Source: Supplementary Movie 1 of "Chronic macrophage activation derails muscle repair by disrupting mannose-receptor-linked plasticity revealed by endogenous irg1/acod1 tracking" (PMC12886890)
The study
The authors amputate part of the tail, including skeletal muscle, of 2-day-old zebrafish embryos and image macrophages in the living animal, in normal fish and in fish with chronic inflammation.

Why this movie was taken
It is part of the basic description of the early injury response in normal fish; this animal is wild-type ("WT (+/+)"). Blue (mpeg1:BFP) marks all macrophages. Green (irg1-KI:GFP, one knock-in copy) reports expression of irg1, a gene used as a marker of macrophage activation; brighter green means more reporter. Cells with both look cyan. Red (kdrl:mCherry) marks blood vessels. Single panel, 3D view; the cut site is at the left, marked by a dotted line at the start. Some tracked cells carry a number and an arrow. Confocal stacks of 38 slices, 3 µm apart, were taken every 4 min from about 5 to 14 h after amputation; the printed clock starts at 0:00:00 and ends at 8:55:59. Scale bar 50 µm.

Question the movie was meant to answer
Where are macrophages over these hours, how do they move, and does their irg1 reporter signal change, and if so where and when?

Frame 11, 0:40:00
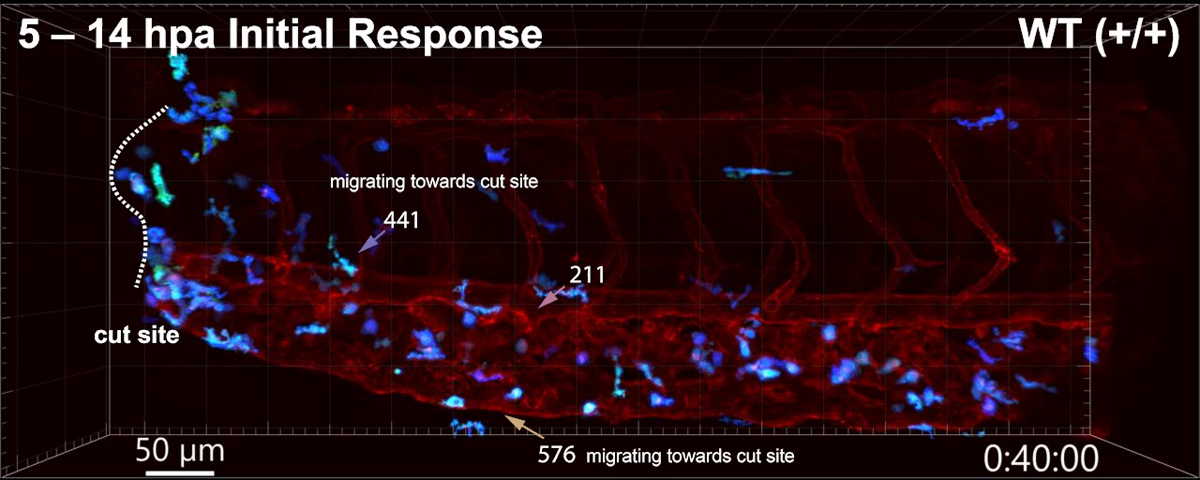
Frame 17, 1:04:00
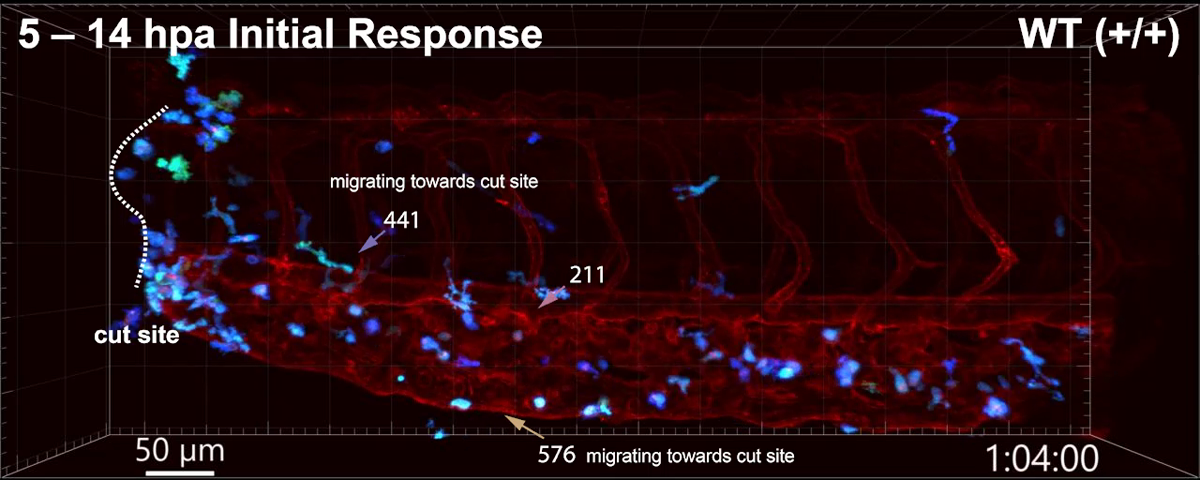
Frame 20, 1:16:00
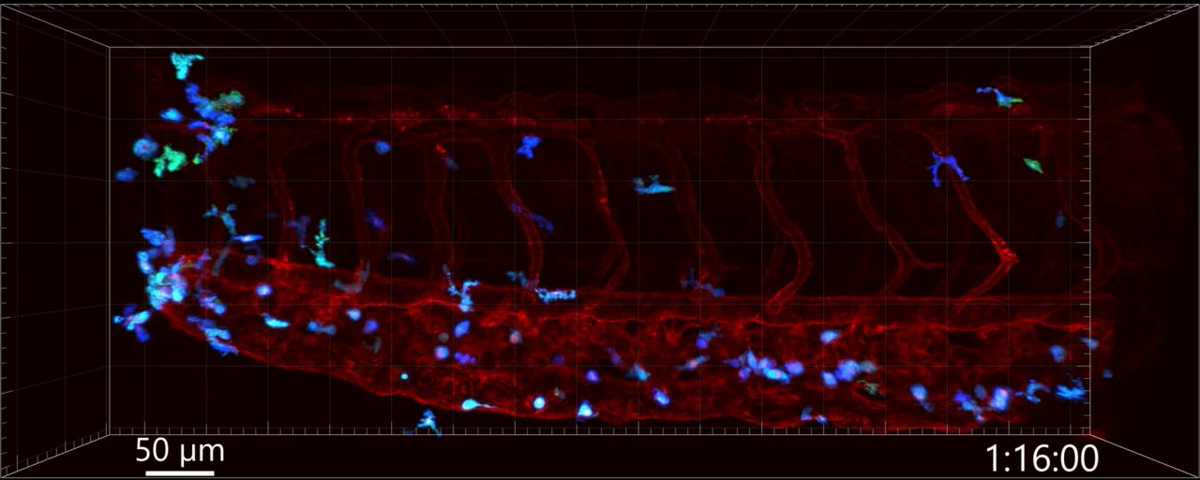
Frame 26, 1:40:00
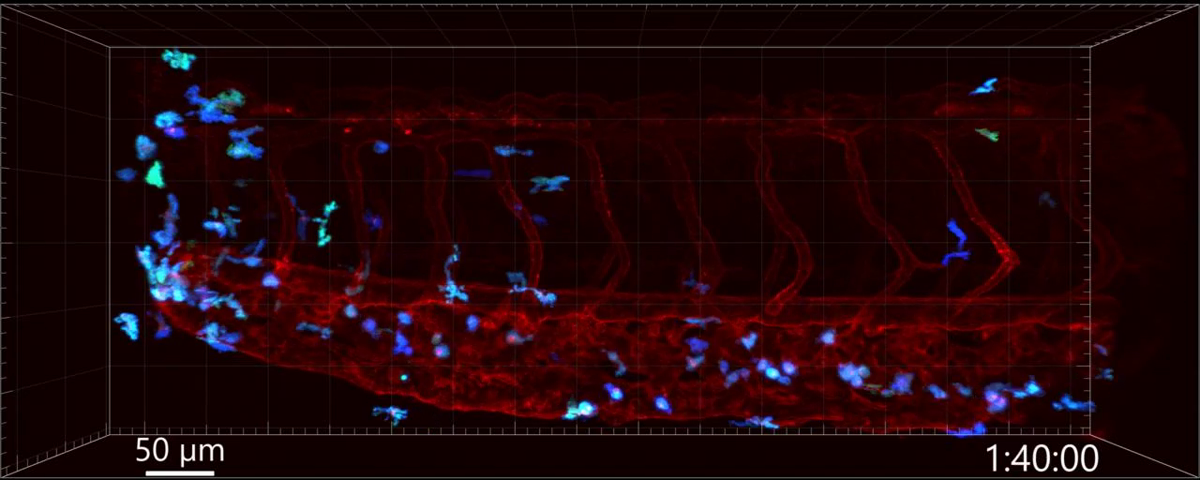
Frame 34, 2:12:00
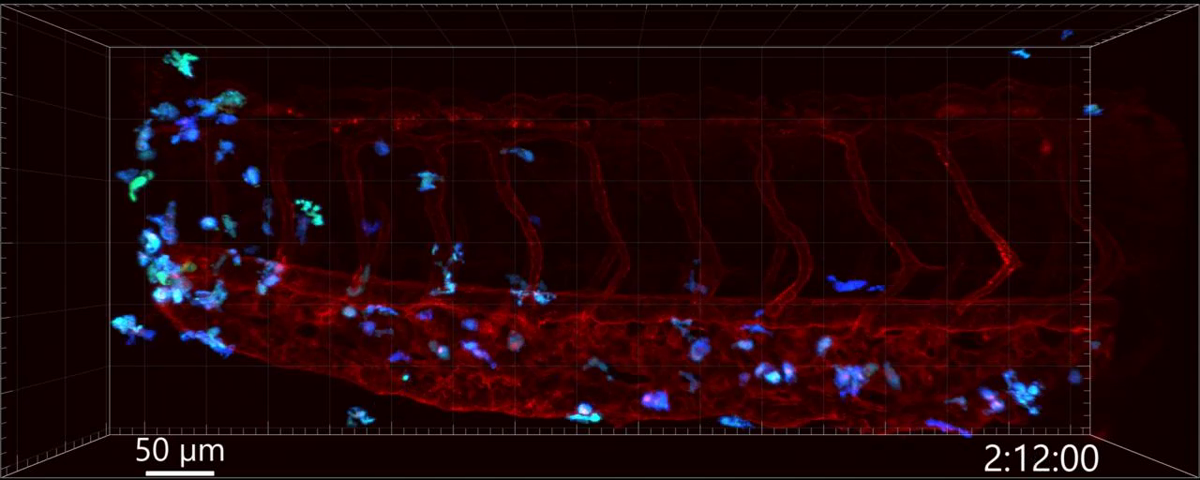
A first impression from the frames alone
A macrophage gains irg1 reporter under continuous watch without touching the wound. Seen: 211 starts mostly BFP. From about 0:40 to 4:36 its GFP-to-BFP ratio climbs from about 0.4 to 1.0 while BFP stays bright and the cell barely travels. It moves toward the wound mainly after the rise. Inference: it is activated in place first and moves later, so arrival is not the trigger. GFP maturation delay means the gene came on earlier still, possibly before filming. A diffusing wound signal, local debris, or contact with passing cells could be the cause. The BFP recruit passes beside it at 3:28-3:48, after the rise has begun, so that contact cannot have started it.

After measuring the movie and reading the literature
One distant macrophage brightens before reaching the wound
One tracked macrophage in a wounded zebrafish tail doubles its activation-reporter signal over about four hours while more than 200 µm from the cut, a behaviour the authors already describe and illustrate with this same cell, and it is not shared by most other cells that could be followed.

Limits first. The test that would decide the cause, an uncut fish filmed over the same hours with raw 3D intensities, is not available. The test of whether the behaviour is general was run and did not support it.

Macrophages reach a wound and become inflammatory, but which comes first? The reader held that cell 211 switches on in place far from the cut, then moves. For this 1 cell, in 1 animal, the rise is real. Displayed GFP goes from 91 to 192 with BFP at 193 and 200, while CHT macrophages just below stay near 100 in GFP. The result is the same at three mask thresholds. During the rise 211 is 230-265 µm from the cut in projection, and it had not reached the wound when last seen.

The order of events is not as described. 211 first moves 48 µm toward the wound, mostly at baseline ratio. It then climbs about 66 µm dorsally while brightening, and only afterwards moves a further 80 µm toward the wound. Since GFP appears late after the gene turns on, the first run may have happened with the gene already active. Movement and activation cannot be ordered from it. After about 4 h the ratio climbs because BFP falls, not because GFP grows.

Is it common? Among automatic tracks of an hour or more, GFP rose 1.3-fold in 5 of 27 outside CHT and wound, and in 5 of 41 in the CHT; both GFP and ratio rose in 3 of 27 and 5 of 41. Those 3 are two pieces of 211 and one at the position of 441. By hand, 441 was already at 0.81 at the start and its GFP rose only 171 to 190, and the cells at the 1374 label were above 1.0 when first measured. Regional medians rise strongly, but cell turnover and BFP fading can do that. Tracks are fragments, so slow rises may be missed; I make no claim beyond 211.

The blue recruit arrives when the ratio is already 0.8-0.9, so it did not start the rise. A wound-derived signal, an unfilmed earlier wound visit and injury-independent activation remain untested. Uncut fish show baseline reporter at single times, which mildly favours injury.

The source paper already says that some macrophages have high irg1 before reaching the cut, and labels and traces 211 itself. A tnfa reporter study saw already activated macrophages arrive from 5 h. Only one cell's curve is left as new.

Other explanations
Shares beside the 60% above. (a) Injury-independent activation, development or imaging stress: about 15%. Against: mean GFP per macrophage about 17 uncut against 36 at 24 hpa (Fig. 4d) and uncut macrophages labelled baseline (Supp. Fig. 8b); these are static and not matched to 5-14 h, so it is untested. (b) Wound contact before 5 hpa with delayed GFP: about 12%. 211 starts about 300 µm away, already heading to the cut; its earlier path is unfilmed. (c) Display drift, BFP fading or depth as main cause: about 8%. BFP fading is real (CHT 162 to 114) but cannot double GFP; a shallower position should raise blue as well, and BFP is level at 193 and 200. Depth was not measured. (d) Overlap or mask error: about 5%; result holds at three thresholds, no green overlap in viewed frames. (e) Contact with the blue recruit as starter: excluded by timing, as it is beside 211 at frames 53-58 when the ratio is already 0.8-0.9.

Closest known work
PMC12886890 (source, opened): same cell, labelled and traced, and the general statement of activation before arrival; lacks a per-cell curve. Nearest outside paper PMC4521581 (Nguyen-Chi 2015, opened): tnfa reporter at a fin cut, macrophages start expression from 3 hpA and 'from 5 hpA already activated macrophages... arrived at the wound'. Same: activation before arrival. Differs: gene, fin-fold wound. PMC8032883 (passages opened): calcium, ROS and NF-kB in macrophage tnfa activation at a fin wound; a candidate signal only. PMC6413720 (passages opened): peripheral and CHT macrophages differ in speed and arrival; no irg1 reporter in the passages read. Left as new: one cell's GFP/BFP curve with its path.

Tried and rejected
General rise in muscle macrophages: dropped after the per-cell count; region medians alone mix turnover and BFP fading. Repeats in 441 and 1374: dropped as rises from low to high. 'Activated first, moves later': rejected. Blue recruit as starter: rejected by timing. Whole-field ratio as control: rejected because BFP fades. Neighbour at (560,305): ratio 0.55 to 0.70 with GFP 113 to 103, showing how much BFP loss alone can do. Local CHT GFP also fell to 66 and 50 in frames 65-80 before 102, so that control is noisy late. Five searches gave no closer open paper for irg1.

